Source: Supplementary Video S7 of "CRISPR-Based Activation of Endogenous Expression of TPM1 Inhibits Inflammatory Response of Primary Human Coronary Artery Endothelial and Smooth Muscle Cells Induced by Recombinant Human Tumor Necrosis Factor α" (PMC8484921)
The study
The authors treat cultured primary human coronary artery endothelial cells with the inflammatory cytokine TNFα (recombinant human, made in HEK293 cells) and examine the actin cytoskeleton, adhesion, cell-cell junctions and migration. They also alter expression of TPM1, a tropomyosin gene, with CRISPR; no such change is indicated for this movie.

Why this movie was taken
It is part of the work on migrasomes, membrane-bounded vesicles that form along the retraction fibres of migrating cells. It concerns cells and a migrasome in the culture medium. Live cells treated with 100 ng/ml TNFα express, from baculoviruses, actin-GFP (green, actin) and talin-RFP (red, talin, a focal adhesion protein); overlap looks yellow. One fluorescence field, with a white-framed inset at upper left that the paper does not explain; it looks like a magnified view. Images every 5 min for 1.25 h, starting 18 h after treatment; 15 frames. No clock or scale bar is visible.

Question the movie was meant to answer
What happens, if anything, between the endothelial cells and a migrasome in the medium, in position, cell shape, movement, and actin and talin signal?

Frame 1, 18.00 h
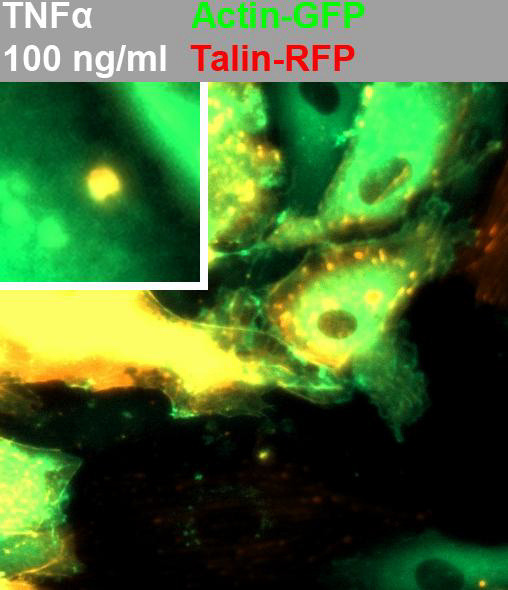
These are coronary artery endothelial cells, which normally form a flat, joined lining and hold to their matrix through integrins. Talin links those integrins to actin, so actin assembly can push an edge forward while adhesions bear the pull of contraction. TNFα is known from other work to reorganise endothelial actin and loosen junctions. Migrating cells can also leave retraction fibres bearing migrasomes, vesicles that may detach, rupture or be taken up by neighbours (PMC9023195). The movie asks whether cells and such a vesicle affect one another.

After 18 h in TNFα, the cells are unevenly spread, with gaps between some neighbours. The central cell carries talin-rich patches around its margin, probably focal adhesions, and thin, ruffled actin sheets extend from it, one into the open space below. A still image cannot show whether these are advancing or retracting. That space is not all bare: faint talin streaks around a dark, nucleus-like oval suggest a weakly expressing cell.

The inset shows a compact, rounded body carrying both actin and talin, the likely migrasome, overlapping a dim actin-labelled cell and separate from a brighter cell edge nearby. Its surroundings match no part of the visible field, so it probably lies outside that field or behind the inset, and it is not the small body in the gap or the one over the lower cell. Its origin is unknown; cell debris or an apoptotic fragment could look alike.

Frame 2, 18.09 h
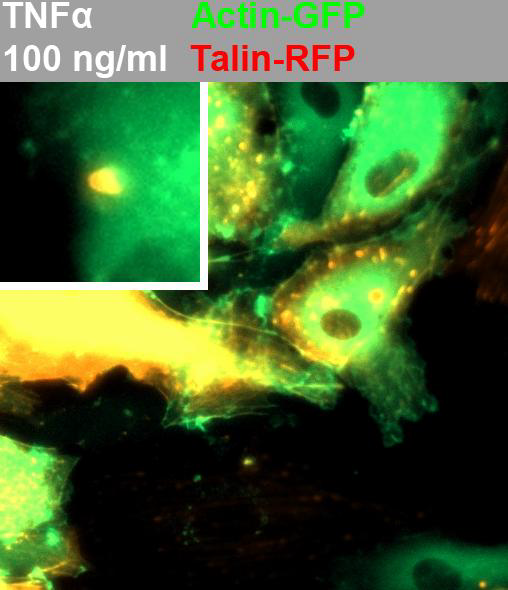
The central cell remodels its free edge while keeping its hold on the matrix. Its lower actin sheet has broadened and pushed small, ruffled lobes a little farther into the gap, while the talin patches around the cell body are nearly unchanged. This fits actin assembly driving protrusion from persistent adhesions. The strongly labelled neighbour has drawn in part of its lower margin and gained actin-rich strands farther along, so protrusion and withdrawal coexist in one cell.

The small body in the gap has moved about two of its own widths, a little under half a nuclear length, toward the lower-left cell, while nearby puncta stayed put, so stage drift cannot explain it. It may be floating or carried on the weakly expressing cell.

The inset body has gone from round to wedge-shaped and its surroundings are entirely different. If the inset follows one body, that body has moved relative to cells or turned, but I cannot match its surroundings to the main field. Contact or uptake is not shown.

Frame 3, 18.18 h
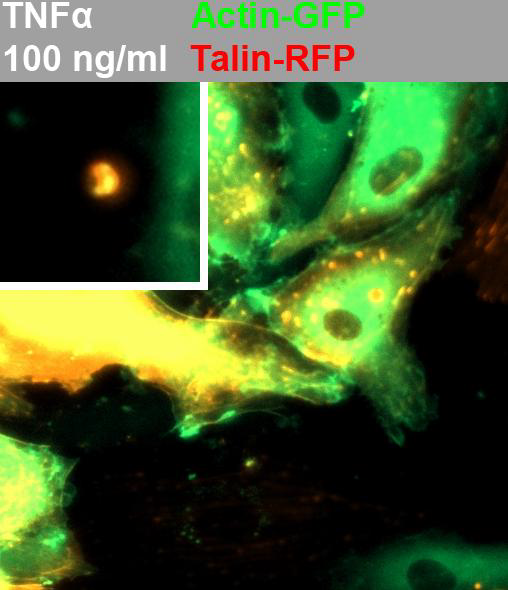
The neighbouring cells keep remodelling their actin while the central cell stays anchored. The terminal lobe of its lower sheet has narrowed to a point, but the sheet reaches as far into the gap and covers about the same area as before, so it reshapes its edge without net advance or withdrawal. Talin patches around its body largely persist. The strongly labelled neighbour has pushed its lower corner slightly outward, and the fringe there has become a smoother arc with a dense actin clump at its end, which suggests local actin assembly in a protruding ruffle, though folded membrane could look as dense. In the upper-left cell, the scattered talin-rich spots have rearranged, with many now clustered near its lower end.

The inset body now lies clear of any actin-labelled cell, so no lasting attachment or uptake is evident. A faint actin dot beside it matches one at the edge of the visible field, which places the body probably just outside that field, off the central cell's free side. It looks notched and more talin-dominated, though losing the cell's actin background, turning or refocusing could explain that.

The body in the gap has barely moved, which makes free floating less likely.

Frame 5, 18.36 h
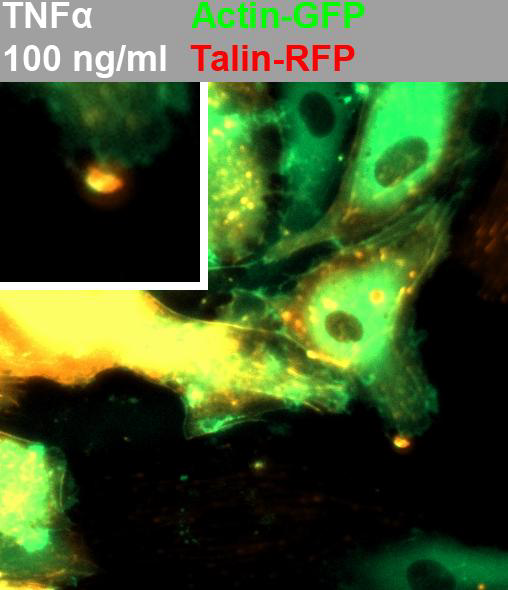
The migrasome candidate has reached the central cell, apparently by its own displacement rather than by the cell reaching for it. The actin- and talin-bearing body entered from the cell's free side, crossing about two nuclear lengths in one 5 min interval to lie just off the lower sheet at 18.27 h. It then moved about two of its own widths to abut the tip, while that tip advanced little. The inset matches this site, so it follows this body, not the one in the gap. Such speed, and a faint actin-only body that seems to have shifted the same way beside it, suggest drift in the medium.

Once against the cell, the body looks flatter and elongated, which could mean adhesion or simply turning. It stays compact and outside the sheet's outline, so uptake is not shown, and overlap at different heights could mimic contact.

The central cell still ruffles, broadening its sheet's outer side, and a sharper talin- and actin-rich streak lines its lower border, probably reinforced adhesion. The upper-left cell has separated further from its neighbour, leaving thin actin strands across the gap, probably retraction fibres.

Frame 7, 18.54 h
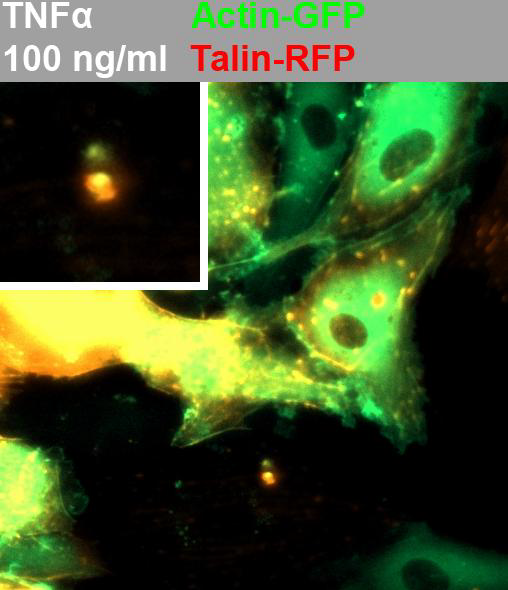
The migrasome candidate has left the central cell, so their meeting was brief and ended without uptake. Within one 5 min interval it moved more than two nuclear lengths from the sheet's tip, too fast for endothelial crawling and more like drift in the medium. It then slowed and now abuts the fainter body in the gap, above the weakly expressing cell. This could be capture by that cell, adhesion between the bodies, or chance overlap. Its actin-rich face has turned from sideways to upward while the rest stays talin-rich, which suggests an unevenly composed particle rotating; the earlier flattening therefore need not have meant adhesion.

The central cell's sheet shows no visible damage or lasting response. It has broadened and gained small talin-containing spots along its outer side, probably young adhesions. Its inner side now meets or overlaps the strongly labelled neighbour, closing the notch between them with dense, ruffled actin; a rebuilt junction is possible but unmarked here. That neighbour also draws its lower corner into a spike.

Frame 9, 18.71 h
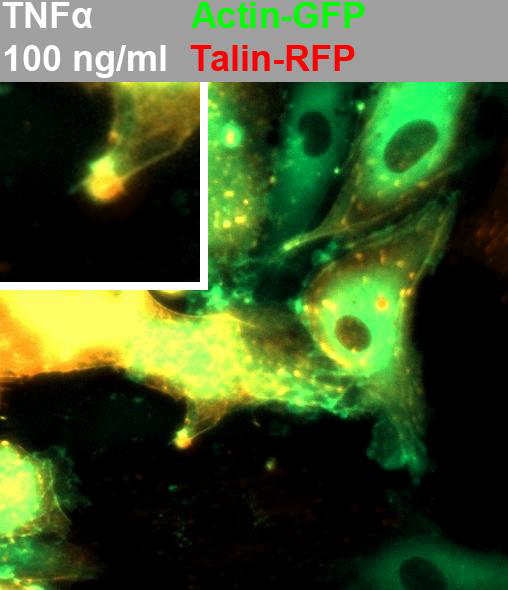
The migrasome candidate has left the fainter body and met a second cell, ending at the spike tip of the strongly labelled neighbour. It first crossed to just below that cell's lower edge with a clear gap, then moved about a nuclear length to the tip. The tip itself barely advanced, so the particle came to the cell, while the edge beside it withdrew and left a narrower spike. Dense actin now caps the body's cell-facing side and a fine actin process projects past it. This may be adhesion with local actin assembly, or just overlap with gathered actin, and the body still sits outside the cell. The fainter body stayed put, so their earlier pairing was brief or chance overlap, not lasting capture.

The central cell extends a ruffled actin fan farther into the gap, while a notch reopens beside its neighbour, arguing against a stable junction. Above it, a cell has pulled back its long process to a blunt, actin-rich end, as expected when a contractile tail loses its anchorage.

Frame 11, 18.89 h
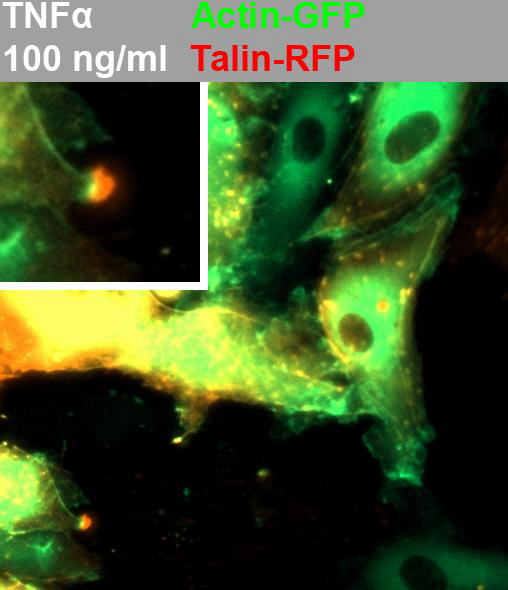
The migrasome candidate has released from the strongly labelled neighbour and reached a third cell, again without uptake. It first lay free in the gap, more than two nuclear lengths away, then moved on to the lower-left cell, whose edge advanced much less than the particle travelled. It now sits at the end of a curved actin strand along that margin, with its actin-bearing face toward the cell. That might reflect anchorage or chance docking after rotation.

The neighbour's spike keeps a small actin- and talin-bearing tip where the body had been, while the departing body looks talin-dominated with actin on one side. Much of the earlier dense cap was therefore probably overlapping cell actin, which weakens the case for local assembly on the particle.

The central cell's fan collapsed to a point, then spread again with a dense actin tip. The lower cell has meanwhile spread a faint actin sheet up to that tip, so the two cells now meet or overlap at their thin edges; whether a junction forms there is not marked. Above the central cell, the retracted process has broadened into a ruffled edge, suggesting renewed protrusion after release.

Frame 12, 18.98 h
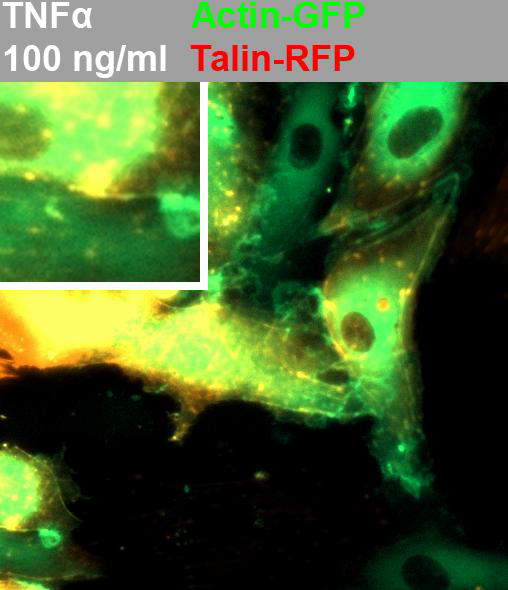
The migrasome candidate has left the free margin of the lower-left cell and probably now lies over or under its body, though uptake is still not shown. The curved actin strand that ended at the particle remains along the edge with nothing at its tip, so any anchorage there was short-lived. The inset has shifted inward to centre on a talin- and actin-rich bulge at that cell's border with the paler cell below it. If the inset still follows the particle, this bulge is the particle or contains it, but an adhesion patch would look the same against so bright a cell.

In the paler cell, a short actin streak has been replaced by a dense actin loop nearby. It lacks talin, so it is probably a membrane ruffle or macropinocytic cup rather than the particle, and I see no particle inside it.

The central cell withdraws its fan's side lobe while its actin-rich tip advances slightly, and ruffling strengthens where its upper side faces the neighbouring cells.

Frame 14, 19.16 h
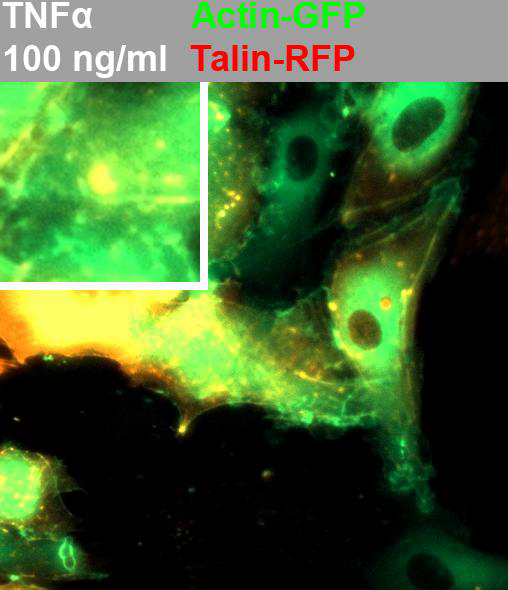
The migrasome candidate keeps travelling after meeting the lower-left cell, which favours a particle passing over or under that cell rather than settling into it. In the inset it slides along the border with the paler cell and past the brighter cell's nucleus, then reaches different cellular surroundings. The bulge seen at 18.98 h has vanished from that border in the main field, so it was probably the particle, not a fixed adhesion patch, and has now passed beyond the visible area. The body stays compact and rich in both proteins, but transport inside a cell cannot be excluded.

The paler cell's actin loop opens into a ring, then lengthens into a double loop, consistent with a remodelling dorsal ruffle or macropinocytic cup. The particle has moved away, so this is not its engulfment.

The strongly labelled neighbour's spike has become a thin point between smooth concave edges, with talin and actin concentrated at its tip, suggesting an adhesion under tension. Actin ruffles thicken along the edge nearby, while the central cell's fan narrows, then branches again.

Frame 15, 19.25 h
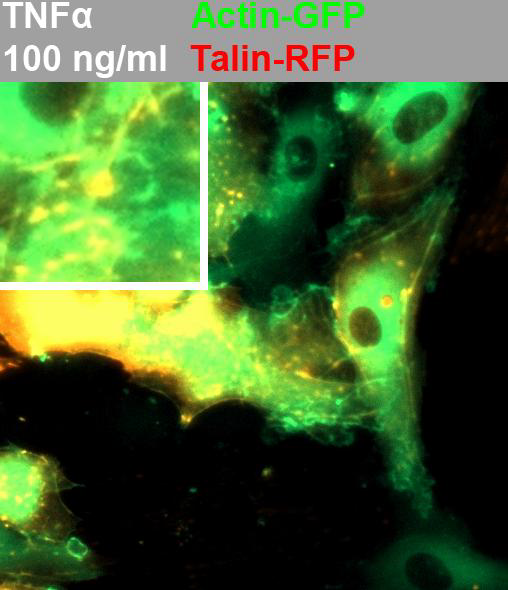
The migrasome candidate is still travelling among cells as an intact body, with no uptake shown. In the inset it keeps its strong actin and talin signals but looks rounder, and it now lies near another nucleus, at the end of an actin- and talin-bearing strand. This could be tethering to a fibre or chance overlap with an adhesion-linked bundle. Because these surroundings lie outside the visible field, I cannot say whether it is above, below or inside a cell.

The strongly labelled neighbour's spike shortens to a blunt cusp but keeps talin and actin at its tip, suggesting that its adhesion slipped or was rebuilt under tension. The paler cell's double actin loop becomes one closed ring nearer its edge, again fitting a dorsal ruffle or macropinocytic cup.

The central cell's fan loses side branches and narrows toward the lower cell. At its opposite end, actin ruffles spread where the cell above has withdrawn its corner. Over the movie, the particle meets several cells without lasting capture, while they ruffle with or without it.

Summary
Endothelial cells move by assembling actin at their edges while talin-linked integrin adhesions resist contraction. From 18.00 h in TNFα, these cells reshape continuously. The central cell keeps talin patches around its body while its actin sheet ruffles, draws in and extends again. By 19.25 h it has become narrower, and the sheet's tip has advanced by more than a nuclear length, meeting or overlapping a faint actin sheet that the lower cell has spread toward it since about 18.71 h. The strongly labelled neighbour pulls its lower margin into a spike by 18.71 h, which shortens to a talin- and actin-bearing cusp by 19.25 h. The cell above withdraws a long process and later ruffles again.

The migrasome candidate, a compact body carrying actin and talin, moves faster than the cells, about one to nearly three nuclear lengths every 5 min while it can be located. It enters from the central cell's free side, meets that cell around 18.36 h and leaves by 18.45 h, reaches the neighbour's spike at 18.71 h, and is at the lower-left cell by 18.89 h. It then passes over, under or possibly within cells, still compact at 19.25 h.

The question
The movie answers this partly. The migrasome candidate makes brief, apparent contacts with at least three cells (18.36, 18.71 and 18.89 h) and stays compact, with its actin and talin sides turning. It keeps crossing the field toward the same side from 18.18 to 18.98 h, past each cell in turn, which fits drift with flow in the medium better than steering by the cells, though brief adhesion or pulling may contribute. I see no lasting capture or clear uptake. Cell edges ruffle and retract near it and elsewhere, so no response can be assigned to contact. Apparent contact may be overlap at different heights, and from 18.98 h its position relative to the cell body is unresolved.

Its origin and identity as a migrasome are unproven. It spans about a third of a nuclear length, so if the nuclei are about 15 µm long it is near 5 µm, against 0.5-3 µm reported for migrasomes in NRK cells (PMC9023195), although glow enlarges it. In the study's movie of migrasome formation, a smaller body stays among the cells, shifting little more than its own width in nearly 5 h. This one is clearly not held in that way. No untreated control isolates TNFα's effect.

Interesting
First, the central cell holds a round, talin-rich body, ring-like at times, beside its nucleus throughout, and it shifts with the cell. It could be an earlier internalised migrasome, another vesicle or an overexpression aggregate. Its persistence is clear, its identity unknown. Confocal z-stacks with membrane and lysosome markers, plus endogenous talin staining, would test this.

Second, the paler cell forms a talin-poor actin loop by 18.98 h that is a closed ring by 19.25 h. It may be a dorsal ruffle or macropinocytic cup; I am moderately confident. Fluorescent dextran uptake, with and without a macropinocytosis inhibitor such as EIPA, would show whether it takes up fluid.

Third, the migrasome candidate appears to carry actin and talin unevenly. The clearest cases are at 18.45 and 18.80 h, when it lies free with no strongly labelled cell behind it, and its actin side points differently each time. This could reflect a former attachment site on a tumbling body, but movement between the two channels' exposures could also separate the signals. Faster, simultaneous two-channel imaging in three dimensions with tetraspanin-4 and integrin markers could separate these and reveal tethering.

